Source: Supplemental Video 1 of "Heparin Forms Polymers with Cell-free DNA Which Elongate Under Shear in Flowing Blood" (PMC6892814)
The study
The authors perfuse citrated whole blood from healthy donors, with heparin added, over collagen-coated glass in a laminar-flow chamber and image it live by fluorescence microscopy. They use SYTOX, a nucleic acid stain that they previously found also binds platelet polyphosphate, and study the SYTOX-positive structures they call polymers.

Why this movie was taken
It is the example recording from the shear experiments. Blood contained 100 IU/mL unfractionated heparin (a raised dose, to obtain more polymers) and 1.5 µM SYTOX Orange. Top: transmitted light (DIC, grey) with SYTOX Orange (yellow-orange) and a red clock. Bottom: a graph of one polymer's measured length against shear rate; a vertical black bar marks the current point. The pump is off at the start; shear is then stepped through 25, 50, 100, 300 and 800 s⁻¹, about 50 s each, then off for about 100 s, in two cycles. Frames are about 5 s apart, for about 12 min. There is no scale bar; the measured polymer is not labelled in the image.

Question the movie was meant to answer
Does the length of a SYTOX-positive polymer depend on shear rate, and how does it behave over repeated cycles?

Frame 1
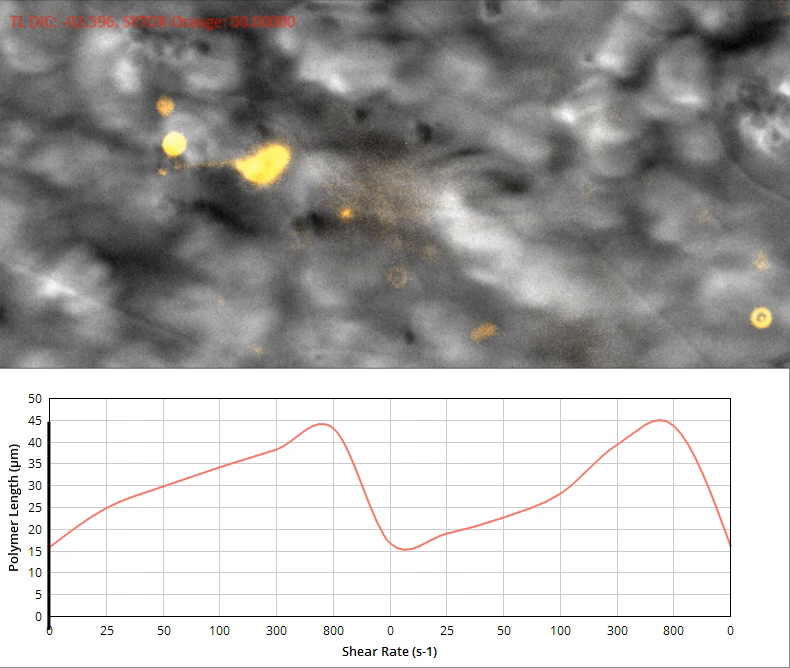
Heparinized whole blood is resting on collagen with the pump off, so any anchored polymer here should be near its unstretched state. Collagen normally captures platelets directly through their collagen receptors and, under flow, through bound von Willebrand factor. Activated platelets then secrete dense-granule polyphosphate, a long polyanion. Citrate chelates calcium and heparin enhances antithrombin, so thrombin and fibrin formation should be strongly restrained, though platelet adhesion can continue.

Crowded, blurred cells, probably mostly red cells, fill the chamber above the surface, and a few coarsely granular cells or aggregates sit among them. The brightest SYTOX-positive material is a compact, tapered body. A faint thread runs from its narrow end toward a group of small, rounded SYTOX-positive bodies, which suggests a tether, although one still frame cannot show where it is attached. Diffuse signal nearby is probably stained material out of focus.

SYTOX cannot by itself separate polyphosphate from DNA, so a dead leukocyte or extruded chromatin could also explain the bright body. The graph puts the unidentified measured polymer at about 16 µm at zero shear. Stepping the shear will test whether drag extends such a polymer, and stopping flow whether it recoils elastically, yields permanently or detaches.

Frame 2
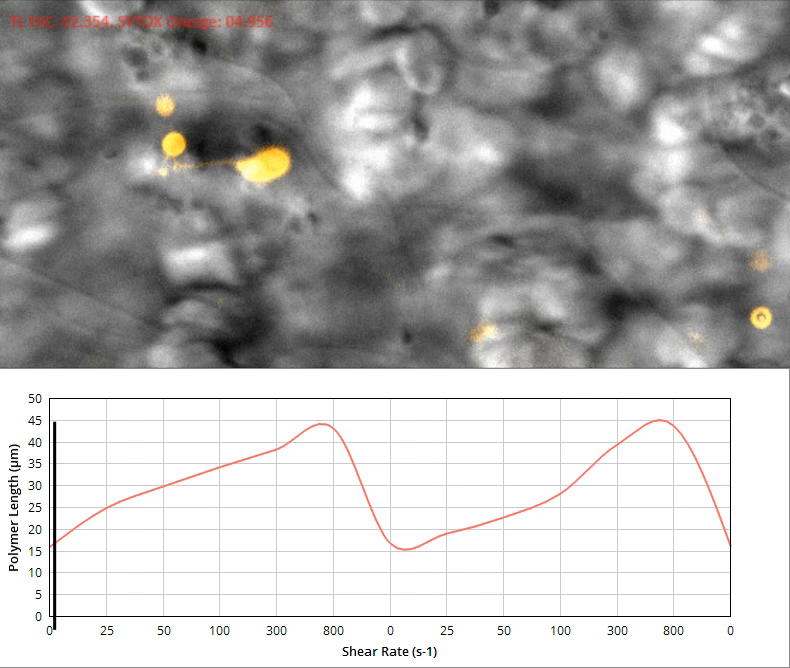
The blood is moving past a layer of material that stays put, which separates adherent from suspended structures. Nearly all the blurred cells have been replaced or rearranged within 5 s. The tapered SYTOX-positive body, its thread and the small rounded bodies keep their positions, as do parts of the granular cells. The persistent thread strengthens the case for a real tether, although its anchor point is still unresolved. The diffuse stained haze and a small bright spot beside it have disappeared, so they were probably unattached and drifted away or out of focus.

The tapered body and its thread have not measurably lengthened, so any drag is still too weak to extend them visibly. The cell movement could be residual drift or the onset of pumping; two frames cannot tell these apart. The graph's small rise lies on a smooth line toward the 25 s⁻¹ value, so it need not be a measurement at this moment.

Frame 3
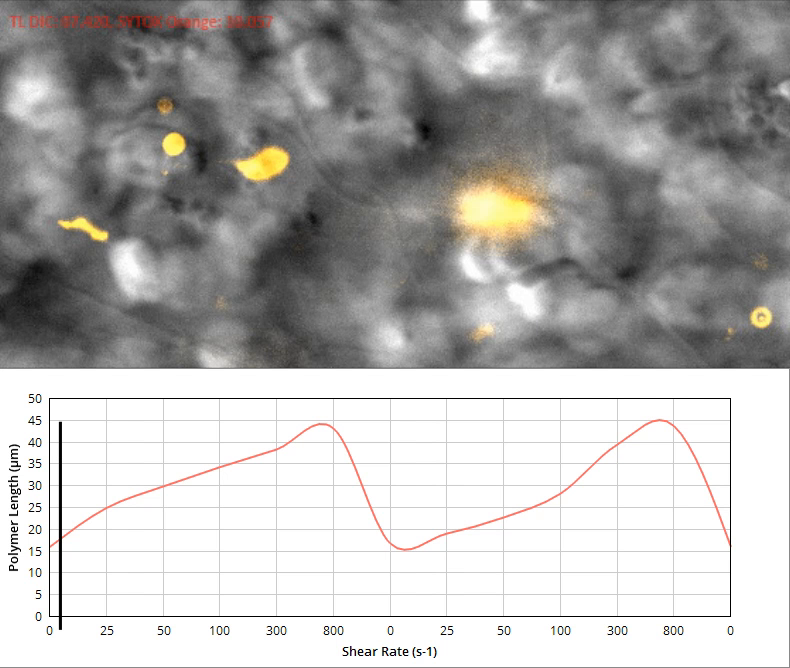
The moving blood has brought in new SYTOX-positive material, while the tapered body stays in place without clear lengthening. A large, diffuse bright body and a thin, bent one, sharp enough to lie near the surface, were both absent 5 s ago. Arrival from the bloodstream explains this better than local secretion or assembly, which would probably build up more gradually. The large body is probably above the focal plane and could be a polymer aggregate or a dead leukocyte with exposed DNA. Whether either has been captured depends on its staying put in later frames. SYTOX was recorded about 2.6 s after DIC, so moving stained bodies cannot be matched to the cells beneath them.

The tether is now barely visible, but two nearby rounded bodies, one much dimmer, hold their positions. A small focus change, or the thread moving out of plane, is as likely as breakage, especially since the tapered body has not moved downstream.

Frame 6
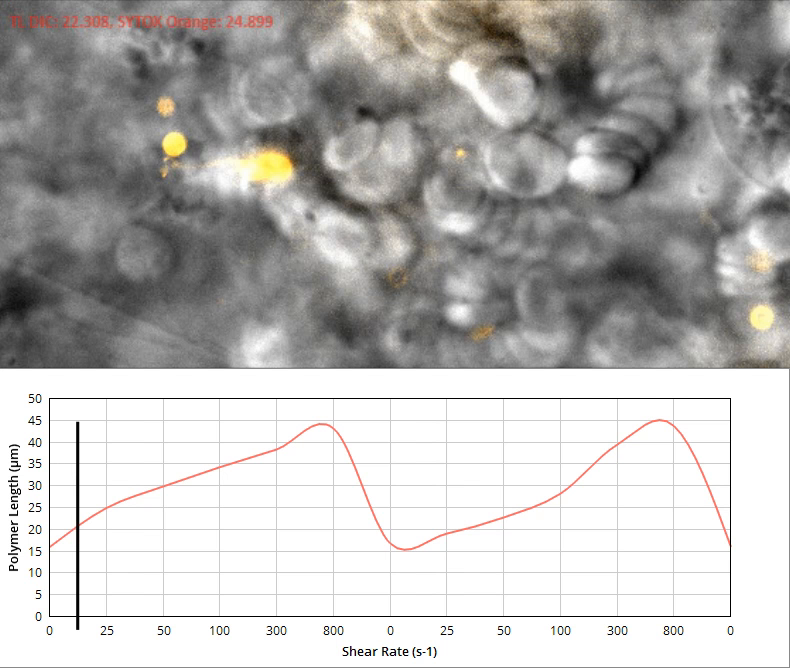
The adherent SYTOX-positive material is keeping its hold while the blood passes over it. The tapered body and the rounded bodies near its narrow end have not moved, and the thread between them is clear again, so its fading was a focus or out-of-plane effect, not breakage. The large diffuse body and the bent thin one were both gone within 5 s, so they were passing through and were not captured. Other stained haze and spots came and went just as quickly.

The blood cells now show as discs and coin-like stacks, which are red-cell rouleaux. In other work, plasma proteins such as fibrinogen bridge red cells into stacks at low shear, and faster flow breaks them up. Their presence suggests weak shear, but cannot separate residual drift from slow pumping.

The tapered body's far end has barely shifted. Its narrow side looks more drawn out, but a bright cell overlaps it and focus may differ, so stretching is not yet established.

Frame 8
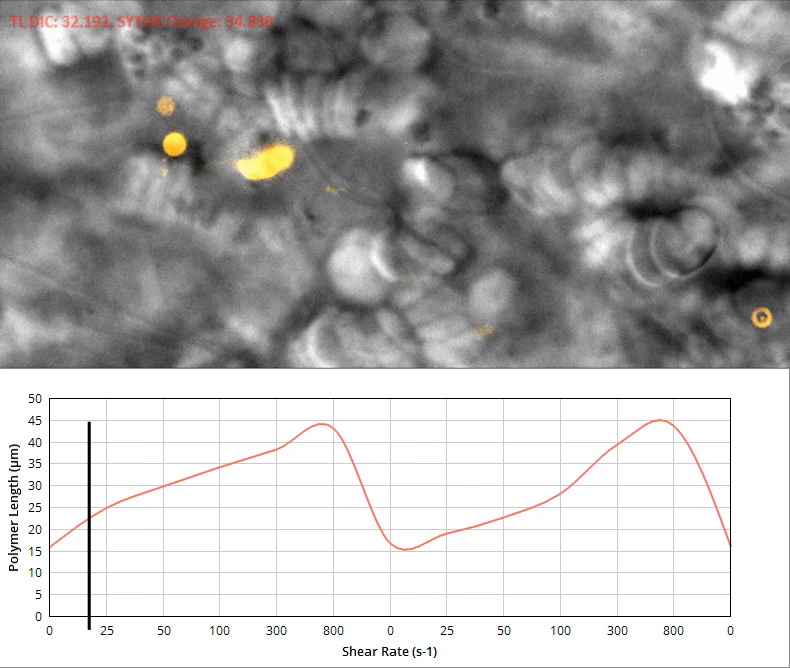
The tethered SYTOX-positive body is still close to its resting length, so drag has not yet visibly drawn it out. Its far end has hardly moved, and the faint thread still leads to the unmoved rounded bodies. The drawn-out narrow side noted earlier was probably a bright cell overlapping it: once that cell had passed, the body appeared as a compact, two-lobed bean and stayed so. A soft, loosely folded mass could also rotate or rearrange into this shape, and focus may contribute.

The red cells have been exchanged twice, yet rouleaux remain, consistent with shear still too weak to disperse them. Using a red cell as a rough ruler, body plus thread spans about two cell diameters, roughly 15–16 µm. This matches the graph's 16 µm resting polymer, so the measured length may include the thread. The graph's climb past 22 µm is not matched here and is probably interpolation.

A distant adherent disc again looks like a ring. A small focus change could do this, as could stain concentrated at a rim. A dim spot beside it has vanished.

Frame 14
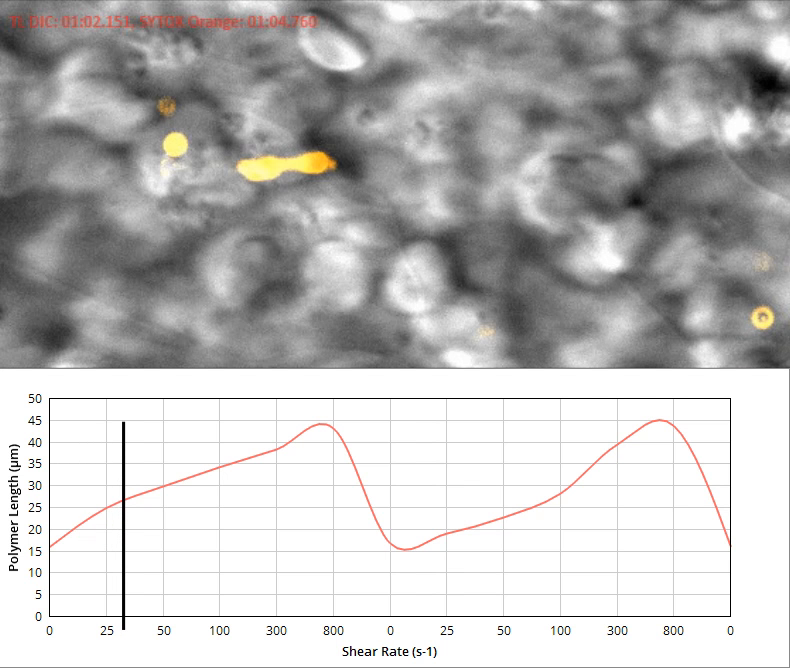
The tethered SYTOX-positive body is now being drawn out by flow, the first clear extension in this movie. Its tether-side end has stayed put while the free end moved steadily away over about 25 s. The body is now roughly 1.7 times as long, lies along the tether's line and has a narrow waist between two lobes. The thinning favours stretching over added material, although a mass tilted toward the lumen and laid down by flow would also appear longer.

The gradual rise suggests viscoelastic creep or slow unfolding, but drag that is itself increasing would look similar. Fewer clear rouleaux remain among the red cells, consistent with rising shear but not proof of it.

The thread has not visibly lengthened, so the folded mass probably yields more easily. The red-cell ruler still gives less than the graph's 27 µm. A dim spot has reappeared beside the ring, so its earlier disappearance was probably a focus effect, not detachment.

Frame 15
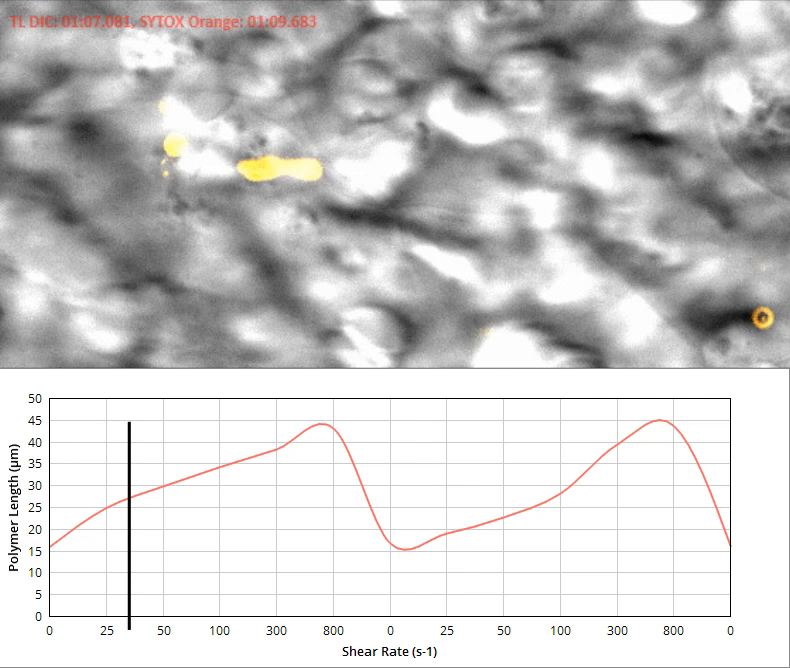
The tethered SYTOX-positive body has stopped lengthening and is slightly shorter, by roughly an eighth, so its extension does not rise smoothly at this time scale. Its tether-side end and the rounded bodies beyond it have not moved. Only the free end has drawn back toward them, and the waist is shallower, which fits a soft mass relaxing slightly between moments of stronger pull. Red cells passing close by probably make the drag on it uneven, and pump pulsation could do the same. The free lobe may also have tilted out of focus, so one small retreat does not establish elastic recoil.

The red cells have again been replaced and many look elongated or edge-on, showing that flow continues but not how fast it is. Brighter transmitted light beneath the stain makes the lobe look paler, so this is no evidence of lost material. The graph's slight rise to about 27 µm does not follow this retreat, consistent with interpolation between measured points.

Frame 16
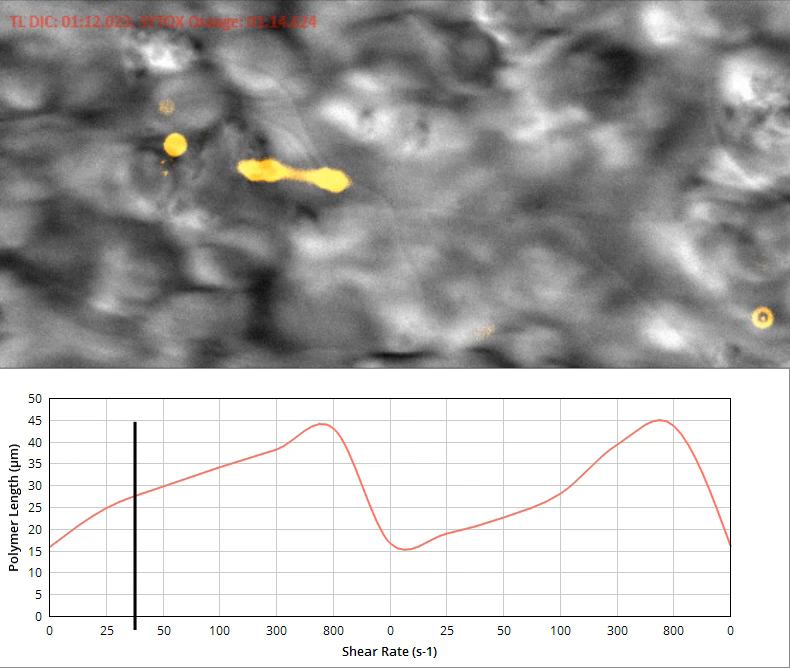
The tethered SYTOX-positive body is yielding to drag again, so the brief retreat was a fluctuation within a longer extension. Its tether-side end has not moved, but the free end has advanced downstream by about a third of the body's previous length, past its earlier maximum. The body is now roughly twice its resting length.

The lengthening is concentrated in the waist, now a thin, dimmer bridge between two compact lobes. This favours unfolding or drawing out of existing material over added material, and tilt alone would not readily thin the bridge this way. The lobes are probably more tightly packed, and the far one may catch more flow and load the bridge.

The rounded bodies have held, although the thread is not visible. Passing red cells look more smeared, which could mean faster flow or only defocus. A shear step, continued creep or a passing cell's push could each explain the jump; the smooth graph cannot decide between them.

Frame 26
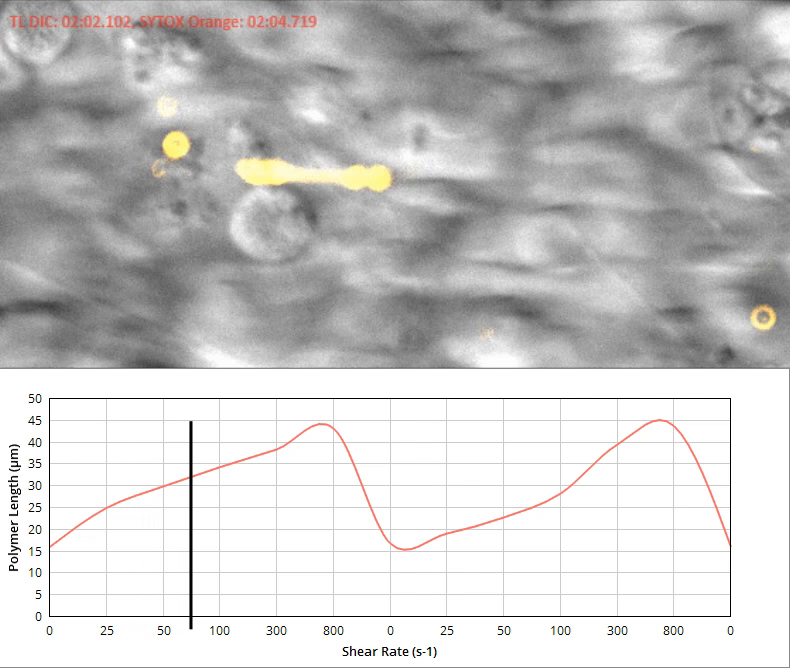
The tethered SYTOX-positive body is yielding slowly to drag, and its anchored end has not moved. Its free end advanced downstream through most of these 50 s in small steps. The body is now about a third longer, roughly 2.7 times its resting length, and lies closer to the flow direction.

The added length is mainly in the bridge, while the downstream lobe has separated into two beads. Compact folds are probably opening one after another. A faint stained filament also trailed beyond the free end for a time, perhaps a loose strand pulled from the mass, and is now barely visible.

Passing red cells are drawn into streaks along the body's axis, which supports faster flow more firmly than before. Still, a rising load and creep under steady load cannot be separated. No sustained recoil interrupts the stretch.

A large round cell, probably a leukocyte, has come into focus beside the body. Its sharpness suggests slow movement near the wall, but one frame cannot show adhesion.

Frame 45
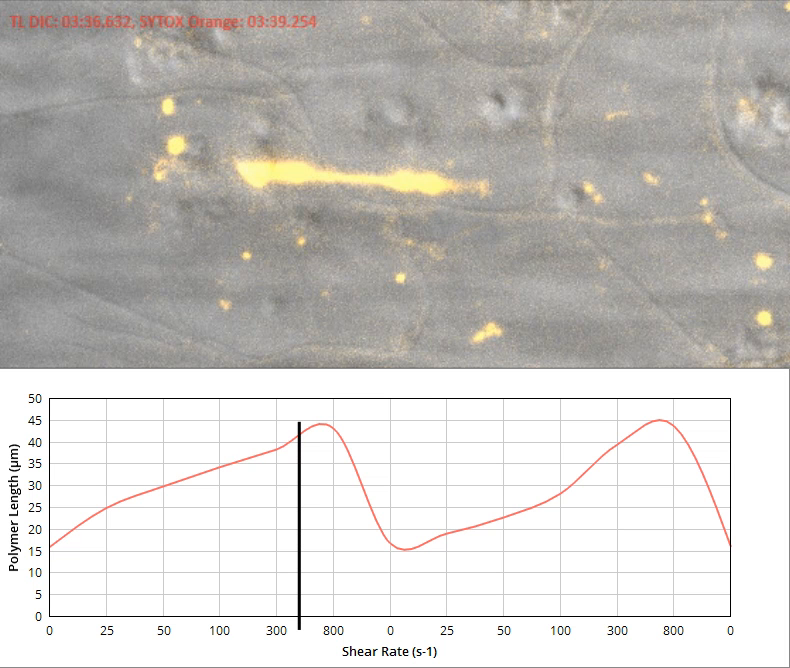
Stronger flow draws out the tethered SYTOX-positive body in bursts, while its anchored end still holds. Its downstream lobe moves farther away and a dim strand grows from its free end, so the body is now about 1.4 times longer in its bright part and about 1.6 times with the strand. The lobe's advance makes this real extension; brighter detection alone could only reveal the strand.

Much of the later gain came at about 02:27–02:41 and 03:11–03:26, each time followed by much slower growth. These bursts are about 50 s apart, the length of one shear step, and the red-cell texture faded further around the same times. Each therefore probably answers a step up in drag, with the soft mass paying out loosely packed material; steady creep alone would not come in bursts. Red cells now blur into faint streaks.

The round cell beside the body was gone within 5 s, so it was not firmly adherent. At 02:12 focus moved nearer the wall, which turned the stained ring into a solid disc, revealed flat outlines of unresolved identity and brought up many small stained spots together. The second disc beside the former ring lies where a dim, blurred spot was seen before, so it was already there and had been out of focus.

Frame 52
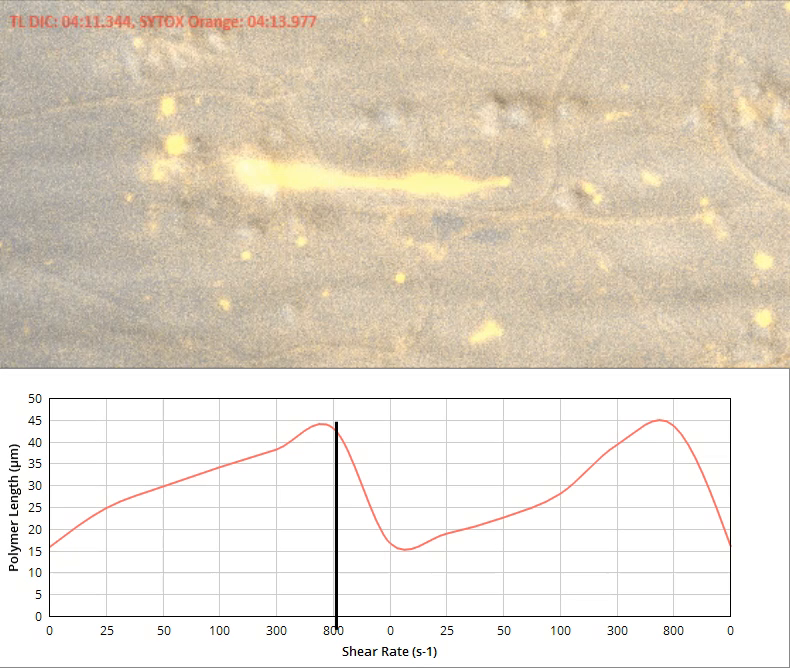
The tethered SYTOX-positive body is well extended under strong flow: it gains less than a tenth in length over 35 s, with no recoil yet. Its anchored end holds while the downstream lobe advances slightly and the dim terminal strand becomes a brighter, tapered tail. The tip hardly moves at first and then advances mainly in the second half, so the soft mass is still paying out material.

If the first stretch, from about 00:50, marked the step to 25 s⁻¹, and later bursts followed at 50 s intervals, most of this interval belongs to the 300 s⁻¹ step. The rise to 800 s⁻¹ is then due only about now, so the near-plateau is a response to 300 s⁻¹ and need not be the limit of extension.

Small stained spots and discs stay in place against red-cell streaks, so they are firmly held. The graph has begun to fall but the tip has not retreated, consistent with a curve drawn between measured points.

Stained haze rises across the whole field, most sharply at the end. Rescaled display or out-of-focus dye could explain this, so the thicker bridge and halo need not mean added polymer.

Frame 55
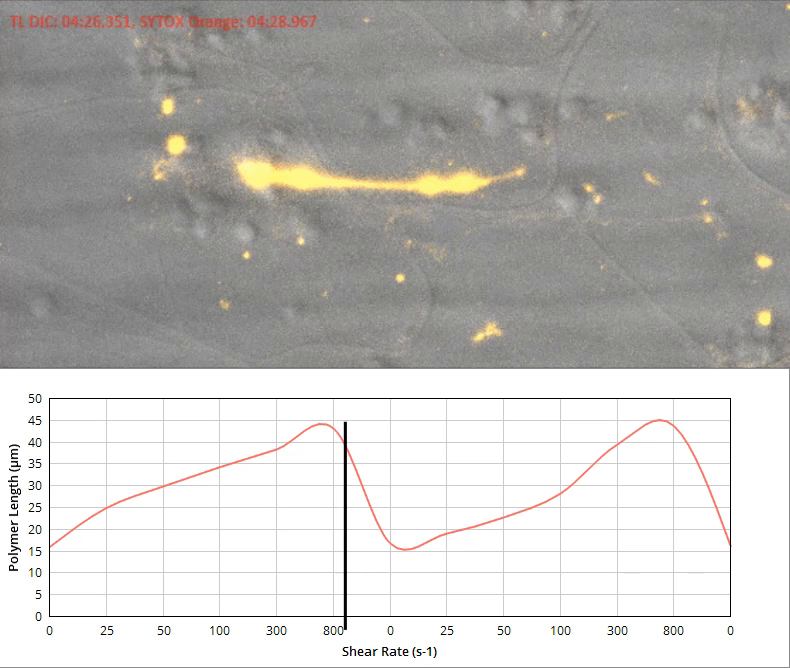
The tethered SYTOX-positive body has been pulled out a little further, by about 6% in 15 s, after gaining only slightly more over the previous 35 s. Its anchored end holds. Most of the new advance was complete by 04:21, and it then slowed again. The bulky downstream lobe moved along with the tip, while the thin tail now tilts off the body's axis.

This small burst comes when the schedule would raise shear to 800 s⁻¹, and the passing blood has lost still more texture, as expected if the red cells move faster. A large rise in shear thus buys only a modest extension, so the network is probably much stiffer when already drawn out, as flexible chains are near full extension.

The field-wide haze brightened further, then cleared within about 10 s, and the body again shows two lobes joined by a narrow, continuous bridge to a beaded downstream mass. Such a reversible, uniform change supports a display or background effect, so the thick bridge was not added polymer. The tail could look longer partly because it is clearer.

Background streaks show flow is still on. The graph's fall to about 39 µm therefore again runs ahead of any real recoil. The small stained spots and the adherent discs keep their hold.

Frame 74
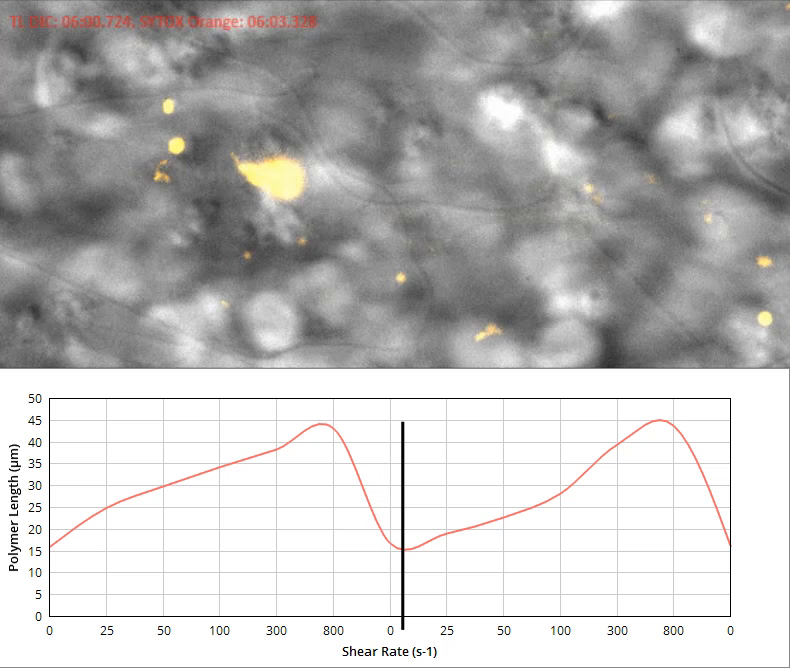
The SYTOX-positive body is recoiling as the flow stops: stretched until about 04:51 and already slightly shorter at 04:56, it is now a compact teardrop about a quarter of its full length. Red-cell streaks had given way to distinct discs by 05:16, when the two lobes were still bridged but the free lobe had drawn back about a third of the way. By 05:31 they had merged into one mass, and shortening since has been slight. This mass is broader than the anchored lobe alone, which favours gathered-in material over loss of the free lobe, although a shed tail cannot be excluded.

Near-complete return to the starting size suggests stored elasticity, probably a flexible, crosslinked network refolding; DNA could do the same. Platelet contraction is possible but unnecessary. The anchor held, and the free end swung obliquely then back, probably with residual currents.

By red-cell scale the body went from about 36 to 9 µm, or from about 44 to 17 µm if the thread to the rounded bodies is counted. The second pair fits the graph, so this is probably the measured polymer with its thread included. Recoil began about 50 s after the bar passed the 800 s⁻¹ label, so each label seems to mark the start of its step and the curve between labels is only a joining line. That explains the graph's early fall.

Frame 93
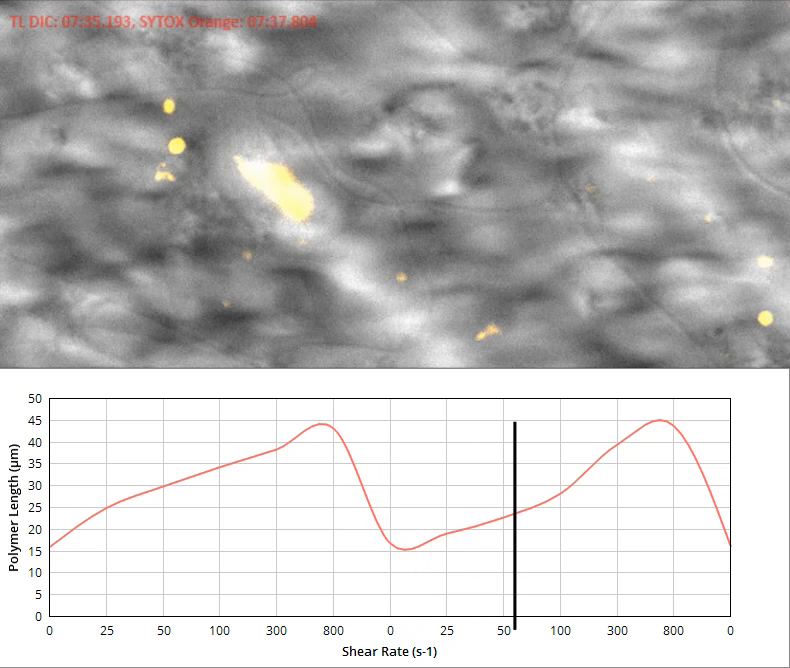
Flow has resumed and the recoiled SYTOX-positive body is stretching a second time from the same anchored end, so its anchor and ability to extend survived the first cycle. It kept its resting shape until about 06:30, when sharp red-cell discs and rouleaux indicated nearly still blood. Slight lengthening by 06:45 and a clearer gain by 07:20, as red cells blurred into streaks, bring it to about 1.3 times its recoiled length.

This stretch looks different from the first: the body narrows as one piece, without a visible waist or separate lobes. It is also lagging, since at the graph's corresponding shear it had extended over twofold. The network probably refolded more compactly or lost its loosest slack, but pump timing could contribute.

Between 07:20 and 07:35 the body swung oblique to the streaks without clearly lengthening. A bright haze now surrounds it, so a passing cell may have deflected it. A large granular cell, probably a leukocyte, lay beside it at 07:20 and then left, so it was not firmly adherent.

